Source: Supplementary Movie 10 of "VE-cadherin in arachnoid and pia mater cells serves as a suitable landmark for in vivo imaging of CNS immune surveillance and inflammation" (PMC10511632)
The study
The authors use two-photon microscopy in living, anaesthetised female VE-cadherin-GFP knock-in mice to image the meningeal layers of the brain and spinal cord, and to place tracers and immune cells relative to them.

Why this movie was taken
It follows T cells at the cervical spinal cord surface, through a surgical window, on day 7 after induction of CD8+ T-cell-mediated neuroinflammation (transferred ovalbumin-specific OT-I cells, then LCMV-OVA virus; in the text the diseased mice also carry ODC-OVA, ovalbumin in oligodendrocytes). Green: VE-cadherin-GFP, at cell junctions of the arachnoid and pia mater and of blood vessels. Red: OT-I CD8+ T cells (tdTomato). Cyan circles mark the T cell to follow. The movie appears to be a series of titled clips (the first frame is titled 'Above Pia', the last 'Arachnoid'), each with a top view (left) and a side view (right) and a printed clock, which may restart between clips. The caption gives scale bars of 50 µm, but those in the frames appear to read 10 or 20 µm; use the printed ones.

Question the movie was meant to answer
Where are the T cells relative to the green layers, and how do their position and shape change over time?

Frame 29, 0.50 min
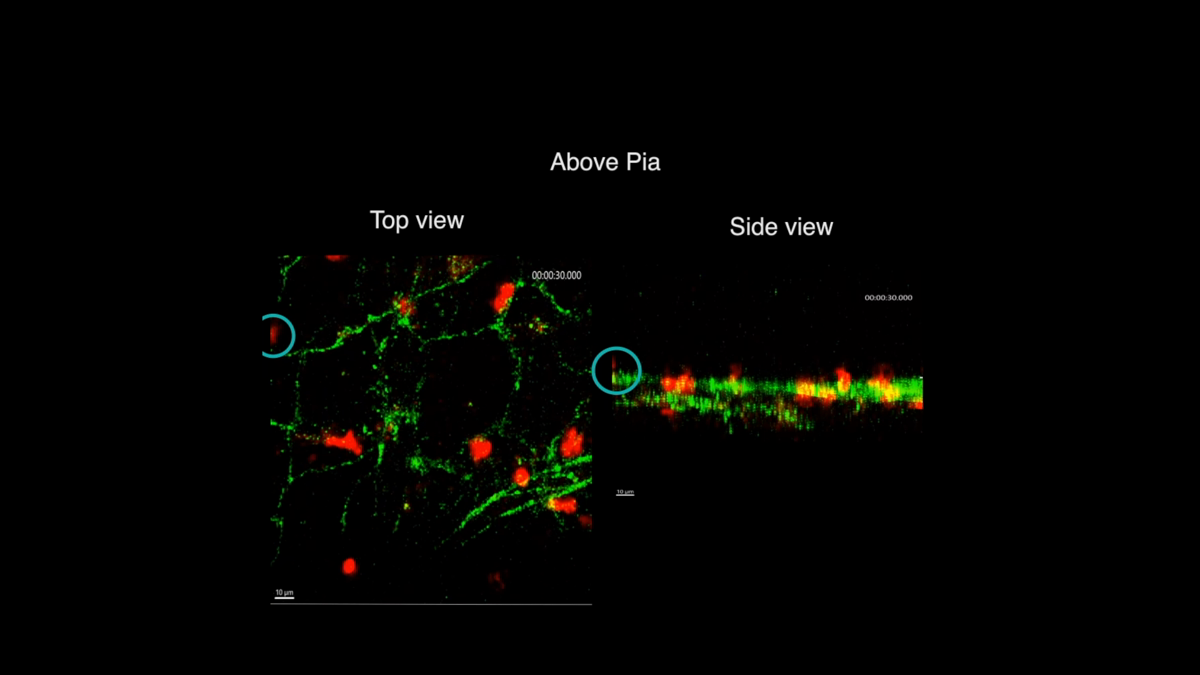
The leptomeninges of the cervical cord are under immune surveillance here, with OT-I CD8+ T cells spread along the VE-cadherin-GFP layers. The arachnoid lies beneath the dura as the outer boundary of the cerebrospinal fluid-filled subarachnoid space, and the pia covers the cord. VE-cadherin marks cell junctions in both membranes and in vessel endothelium. Activated T cells normally leave vessels and crawl through these compartments, where meeting their antigen can slow or arrest them. In this model, ovalbumin in oligodendrocytes provides a target within the cord, so the movie asks which side of each membrane the cells occupy and whether they patrol, stop or cross.

From above, the junctions outline broad, polygonal territories, probably pial cells, while the closely spaced parallel lines near one edge probably belong to a vessel. About ten T cells are scattered among them; most are compact and roughly 10 µm across, but one is drawn out, a shape suggesting migration. In side view, most T cells sit at or just above the main junctional layer, and one lies deeper. Axial blur means overlap alone cannot show a T cell crossing the layer. The circled cell is only partly in the field, at the layer's upper face, consistent with an above-pia position; its movement is still unknown.

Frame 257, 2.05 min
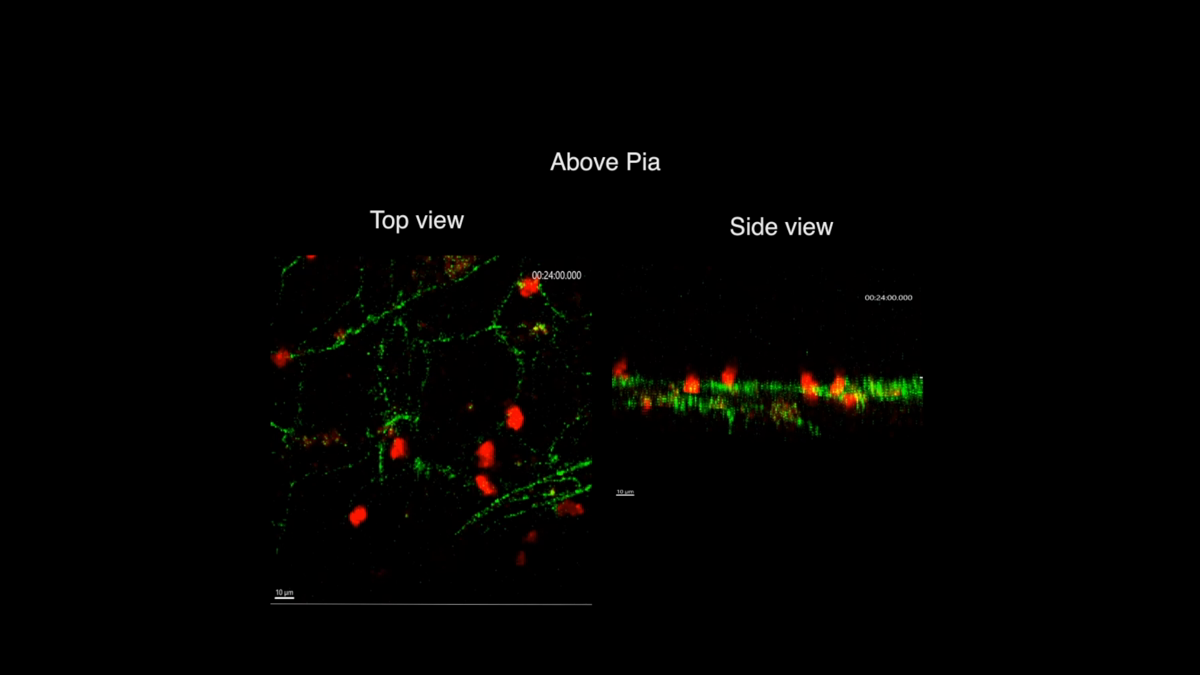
Most OT-I T cells are patrolling the cord surface, although a few pause. Printed time runs from 0.5 to 24 minutes, but 6 to 16 minutes are not shown. Most cells move several cell lengths while the VE-cadherin-GFP junctions stay put, so tissue drift cannot explain the movement. The circled cell enters the field and travels roughly 45 µm between 3.5 and 5.5 minutes. After the gap, the marked cell, which need not be the same one, moves about 45 µm between 17 and 19.5 minutes, passing the end of the vessel-like lines. Both stretches give about 20 µm/min, fast amoeboid crawling. It then appears to turn back about 20 µm, rounds up and stays almost still from 20 to 21 minutes. From the side it stays at or just above the main junctional layer, with no clear crossing, which supports the above-pia label.

Neighbours switch between rounded and elongated. Two stay in contact for about five minutes and then separate, and another barely moves from 16 to 21.5 minutes. Crawling with such pauses and shape changes suggests actin-driven search with adhesion or brief antigen scanning, rather than passive carriage by fluid. The circled cell becomes hard to identify after 21.5 minutes, leaving its fate unknown.

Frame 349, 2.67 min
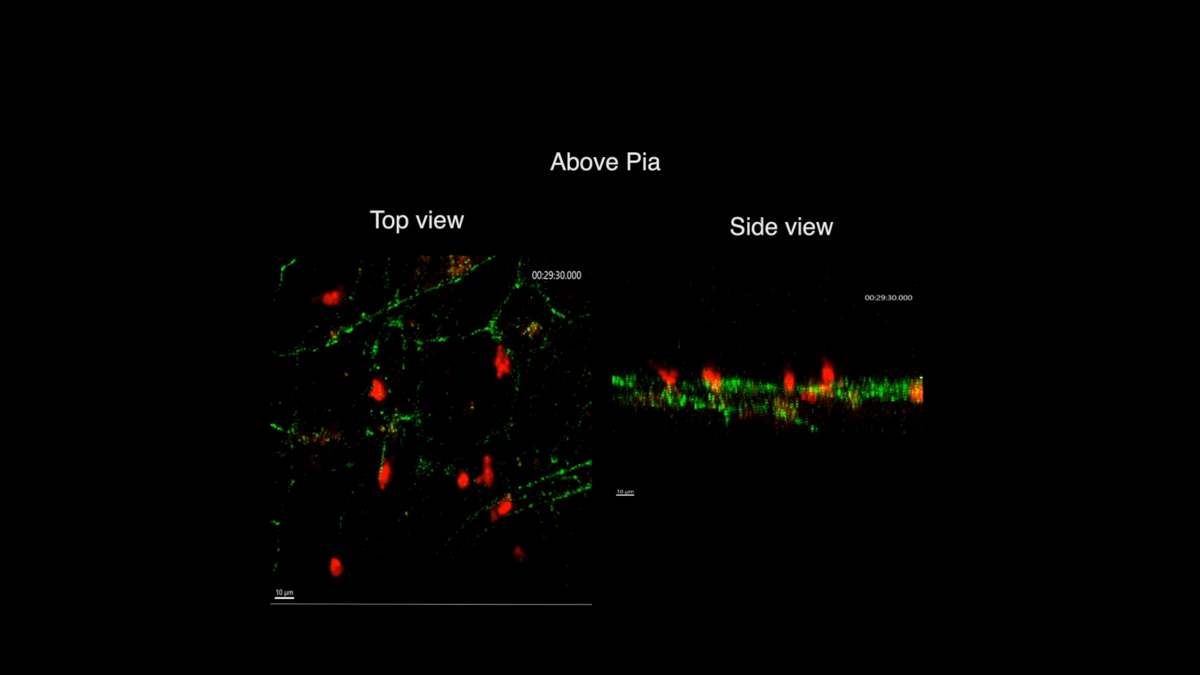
The OT-I T cells keep patrolling until 28.5 minutes, and then several are swept along far faster than they crawl. At 29 minutes some appear only as rows of beads about 20–40 µm above the junctional layer, and another near the pial surface is smeared into a chain about 20 µm long. Successive depth sections probably caught each cell at a new place, so they moved within seconds. The VE-cadherin junctions shift by only a few micrometres, so tissue motion does not explain it. Detached cells carried in the cerebrospinal fluid fit best, and by 29.5 minutes the beads are gone.

Before that, behaviour differs from cell to cell. One crawls about 70 µm between 24 and 28.5 minutes, roughly 15 µm/min. Near a junctional corner it meets a second T cell coming the other way, and the two leave in different directions. The second cell probably slows there for a minute or two, becomes forked and then moves on, as if probing the surface.

Another T cell stays within about 15 µm throughout, yet keeps stretching and contracting, so local adhesion or antigen on a nearby presenting cell could be holding it; no antigen contact is shown. T cells beside the vessel-like junctions elongate along them, suggesting guidance by the wall. In side view, several cells still project above the upper junctional layer, and no crossing is resolved.

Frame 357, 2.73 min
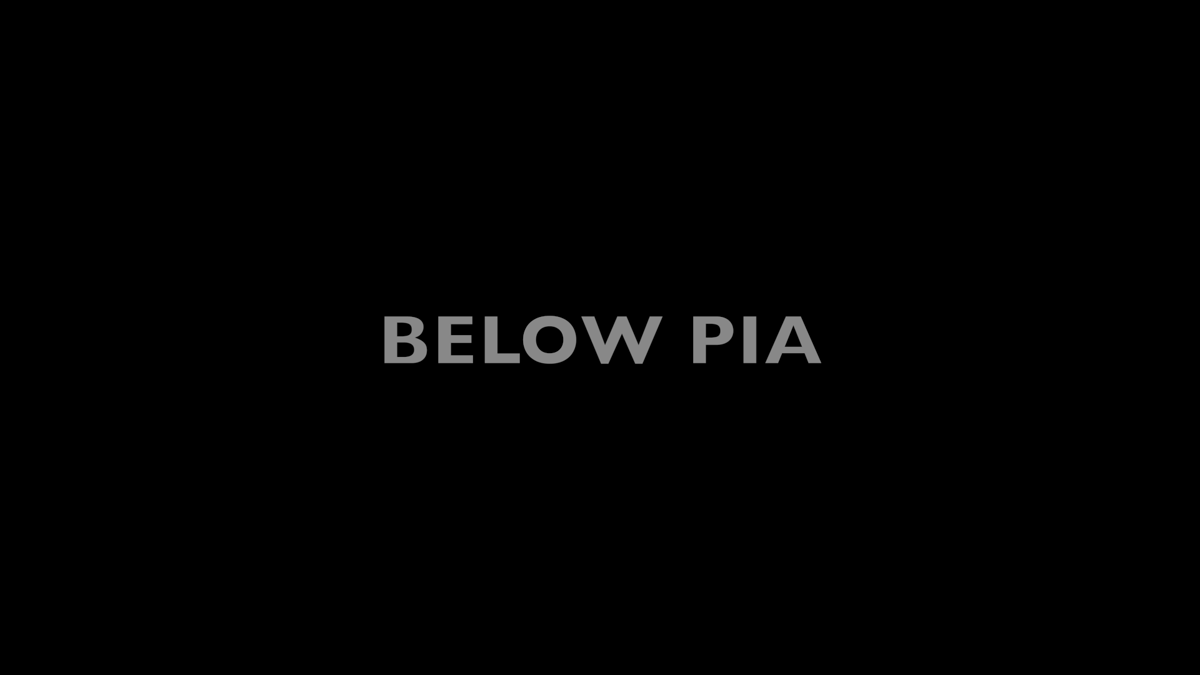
No T cell behaviour can be read here, because the above-pia clip has ended and a title card introduces T cells below the pia. The change of compartment is therefore a change of clip, not a cell seen crossing the membrane. At the end of the last clip, most OT-I T cells still projected from the upper face of the junctional layer, with one lying partly beneath it.

Below the pia, a T cell would be on the cord side of the barrier, bordered by the astrocyte endfeet of the glia limitans and closer to the ovalbumin-expressing oligodendrocytes. If antigen is reaching cells there, T cells might slow, round up or stay in place more than those patrolling above. If they keep crawling, either antigen is scarce at this depth or they are still searching.

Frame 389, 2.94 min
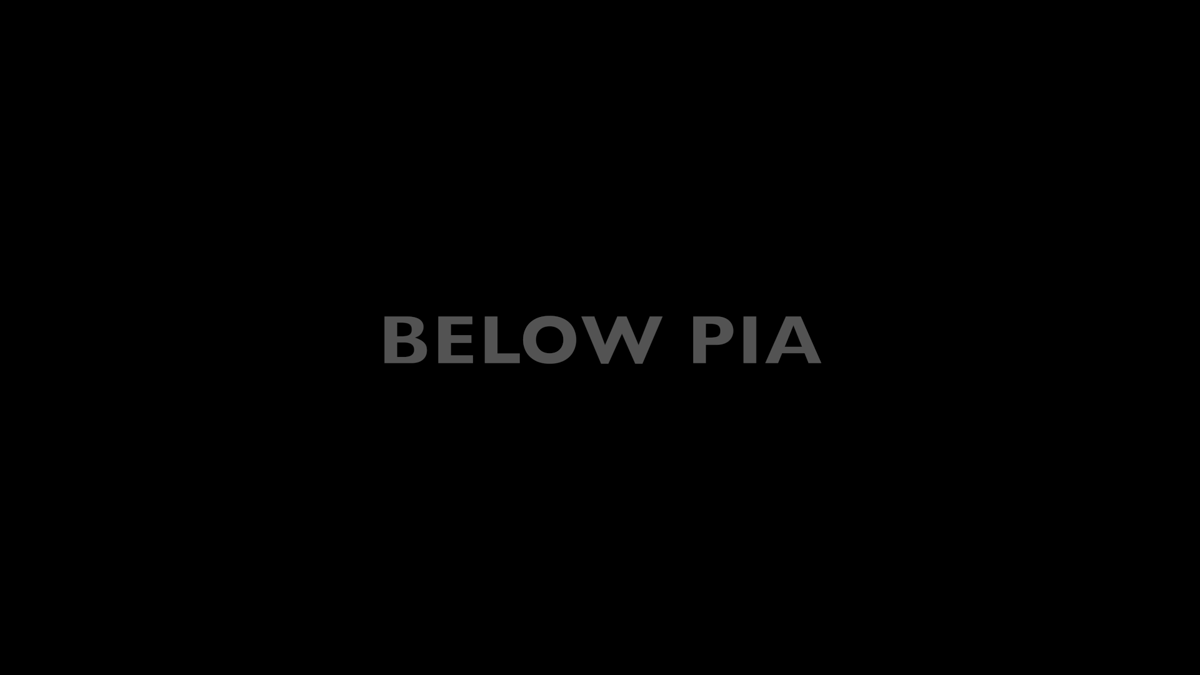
The T cells and membranes stay out of view while the "below pia" title fades, so this interval tells us nothing new about movement, antigen contact or crossing.

One limit matters for reading the coming clip. VE-cadherin-GFP marks pial and vessel junctions, but not the glia limitans, the layer of astrocyte endfeet and basement membrane that forms the cord's own border. An OT-I T cell seen on the cord side of the pial junctions could therefore be in the thin space between pia and glia limitans, beside a vessel, or inside the cord tissue. Only the last would put it directly among oligodendrocytes. The side view can show which side of the pia a cell is on, but probably cannot separate these possibilities without a glial marker.

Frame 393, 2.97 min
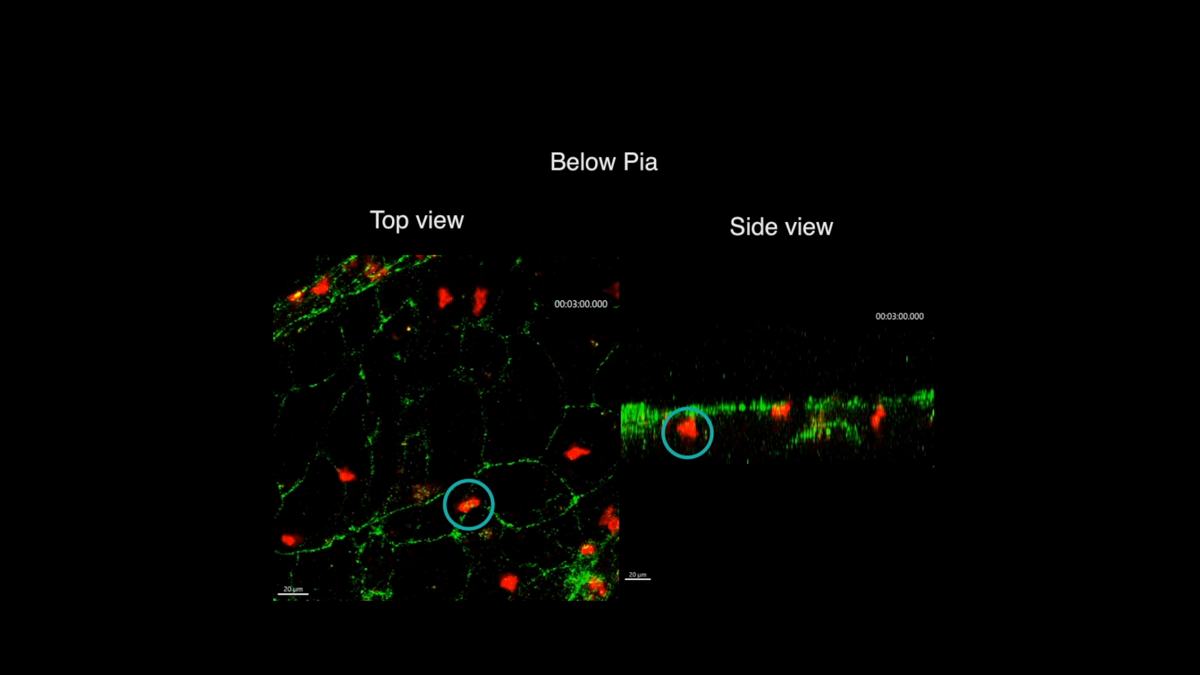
At least one OT-I T cell now lies on the cord side of the pial junctions, so the effector cells are not confined to the fluid-filled space above. In side view, the circled cell's centre sits roughly 10–15 µm beneath the VE-cadherin-GFP layer and most of its body is clear of it. That offset is hard to explain by axial blur alone. The side view runs mirror-reversed to the top view, however, and matched that way this deep cell is a neighbour almost 80 µm from the one circled from above. The cell circled from above overlaps a junction line, and its own side-view signal lies against the underside of the layer, so its side of the pia is not settled.

Another neighbour reaches down from the layer, and none can be called crossing from a single moment. Junctions dipping below the layer probably belong to a vessel, so T cells could reach this depth from its wall as well as through the pia.

The clock has gone back to 3 minutes because this is the same recording as the above-pia clip, shown over a wider, overlapping field: junctions and T cells coincide at matching times. The compartments are therefore being used side by side, and the cell circled from above was already near this border in the earlier clip.

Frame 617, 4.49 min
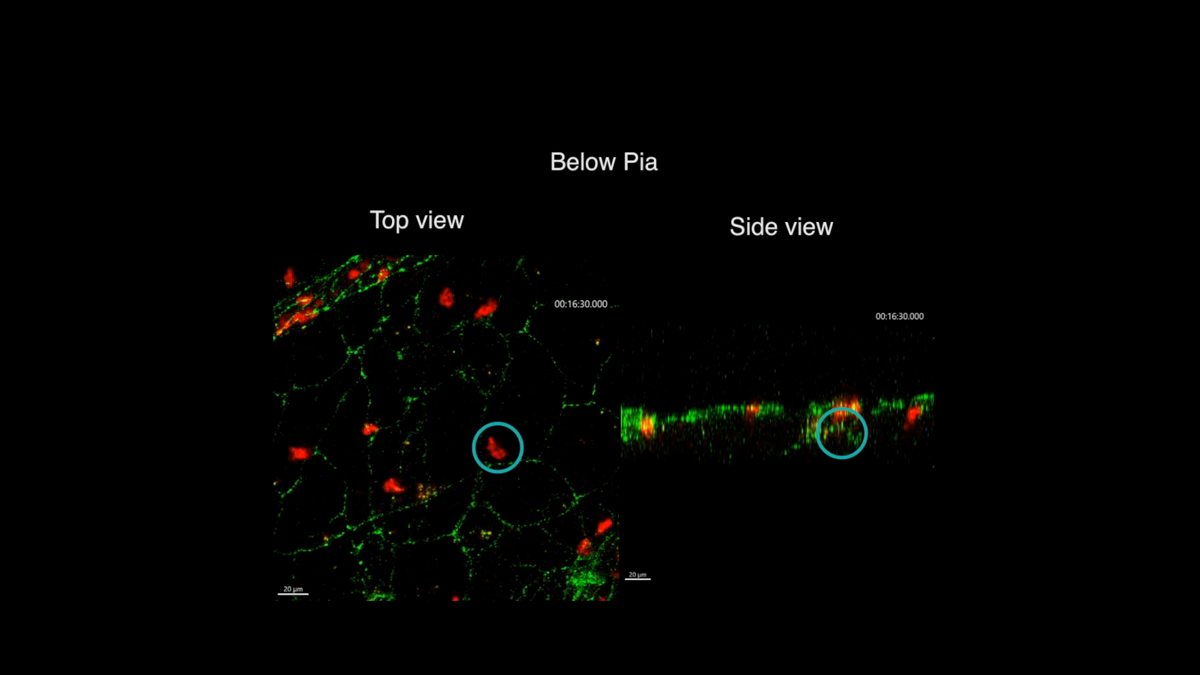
The two circles follow different OT-I T cells, and both keep migrating at the pia. From above, the circled cell covers about 40 µm in 13.5 minutes, roughly 3 µm/min, repeatedly shortening, bending and putting out lobes while the VE-cadherin-GFP junctions hold their positions. In side view its matching signal stays within about 5 µm of the junctional layer, too close for axial blur to place it on either side. This is slow crawling without arrest: helper T cells in the spinal subarachnoid space of mice with EAE averaged about 4–5 µm/min (PMC10151683).

The side-view circle follows the neighbour instead, which travels about 120 µm at 9 µm/min. It lies about 10 µm beneath the layer at 3 minutes and again from 10.5 to 12.5 minutes, coming nearer in between, then merges with the vessel-like junctions by 16.5 minutes. The clear below-pia position therefore belongs to the faster cell, so depth alone does not slow T cells here.

From above, the two overlap near 9.5 minutes. The tall column seen from the side at that moment is these two cells stacked at different depths, rather than one spanning the pia. They separate without a lasting stop, and no crossing is established.

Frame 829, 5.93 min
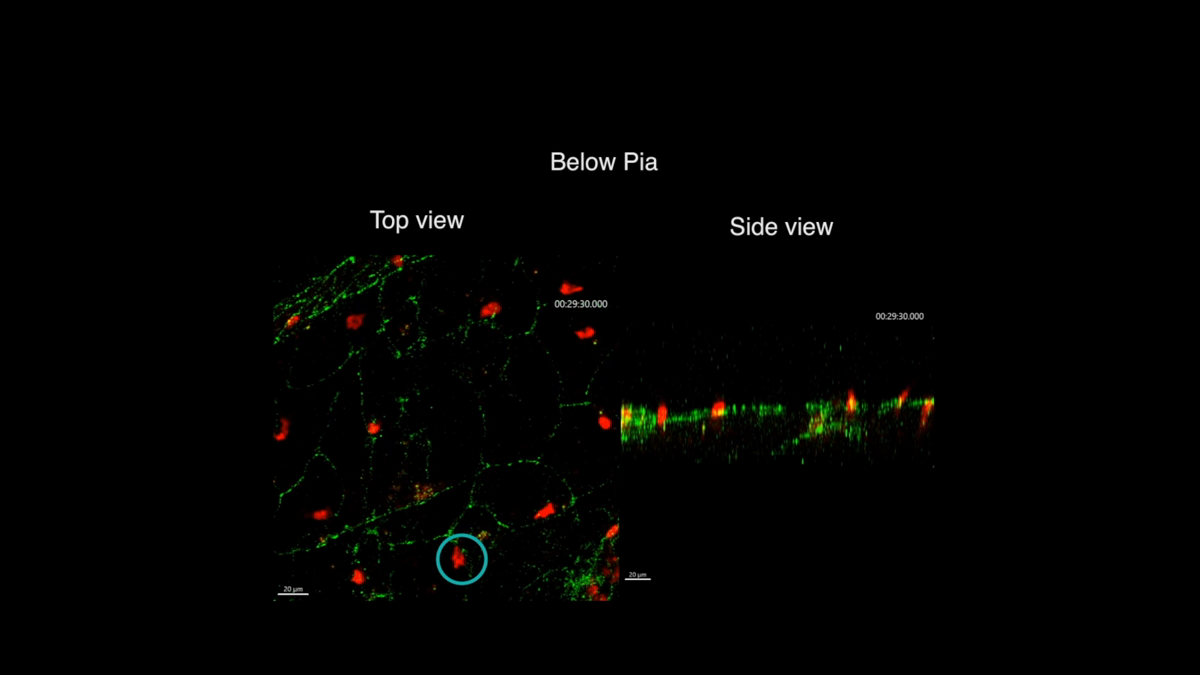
The OT-I T cell circled from above now commits to a direction, patrolling along the pia rather than arresting. From 16.5 to 29.5 minutes it travels about 80 µm at roughly 6 µm/min, nearly twice its earlier pace, bending, elongating and becoming lobed as it goes. It passes two lines of VE-cadherin junctions without a lasting stop. Its side-view signal stays within a few micrometres of the junctional layer until about 25 minutes, then leaves the displayed section, so it cannot be assigned to one face of the pia. The side-view circle still follows the other T cell, which crawls on up to about 10 µm beneath the layer at roughly 7 µm/min until it leaves that view.

A faster neighbour meets the cell circled from above at 26–28 minutes and leaves in nearly the opposite direction; neither is held. This is the same meeting that the above-pia clip showed, seen again because both clips show one recording.

Other T cells stop. One rounds up and barely moves from 25 minutes, and another, at or just above the layer, holds its place throughout. Adhesion or local antigen could hold them. Fast cells above, slower cells at or below and stationary cells on the surface all coexist, so speed varies with each cell's state and not just its depth. At 29 minutes a beaded streak again marks T cells displaced rapidly above the pia.

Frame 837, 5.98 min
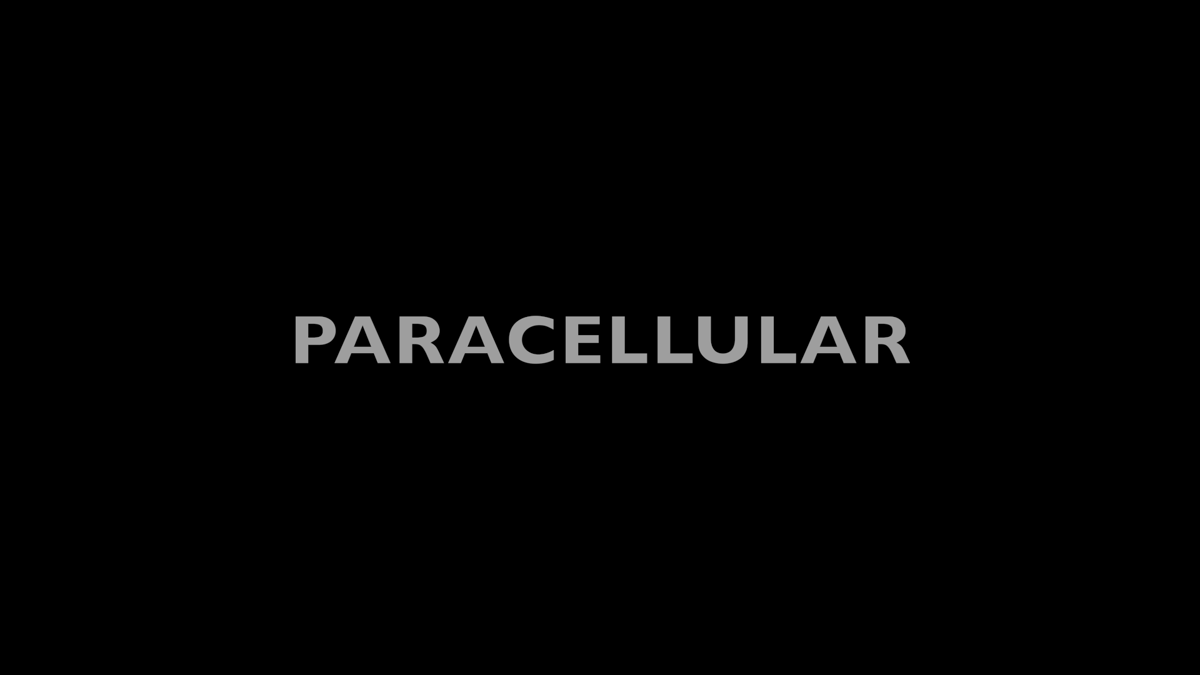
No OT-I T cell behaviour can be read here: the below-pia clip has ended, leaving its circled cell's later depth unresolved, and a title card announces "paracellular". The authors are probably turning from T cells on one side of the pia to T cells passing, or lodged, between neighbouring pial cells.

VE-cadherin is well placed to test that, because it marks the contacts a paracellular route must use. In blood vessel endothelium, leukocytes crossing this way push VE-cadherin aside into a brief gap that reseals behind them, whereas transcellular crossing goes through a cell body and leaves the junctions intact. A convincing case here would be a T cell centred on a junction line from above, narrowed at the layer with parts on both sides, and ideally ending on the opposite side. Overlap with a junction alone would fit equally well with a cell crawling along or just beneath it.

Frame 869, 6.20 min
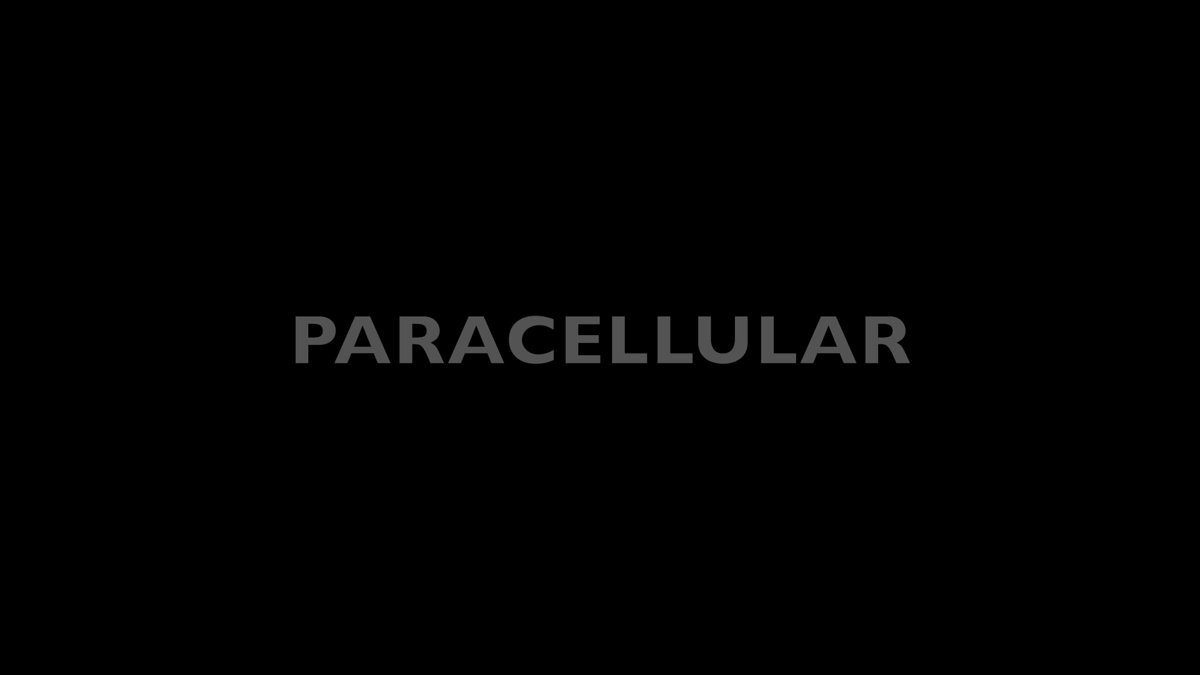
The T cells and pial junctions stay out of view while the "paracellular" title fades, so this interval shows no migration, junction opening or crossing.

Timing will matter in the coming clip. In blood vessel endothelium, a leukocyte usually squeezes through a junction within minutes, and the VE-cadherin gap is only a few micrometres wide before it reseals. The earlier clips' printed times fall on half-minutes, so a crossing that fast should span several time points, but a small gap could be hidden by blur or by the T cell's own signal. An unbroken VE-cadherin line would therefore not rule out passage between pial cells. A T cell that lingers at a junction would be ambiguous too: it could be squeezing through, held by adhesion, or using the cell border as a track. Only a change of side would separate these.

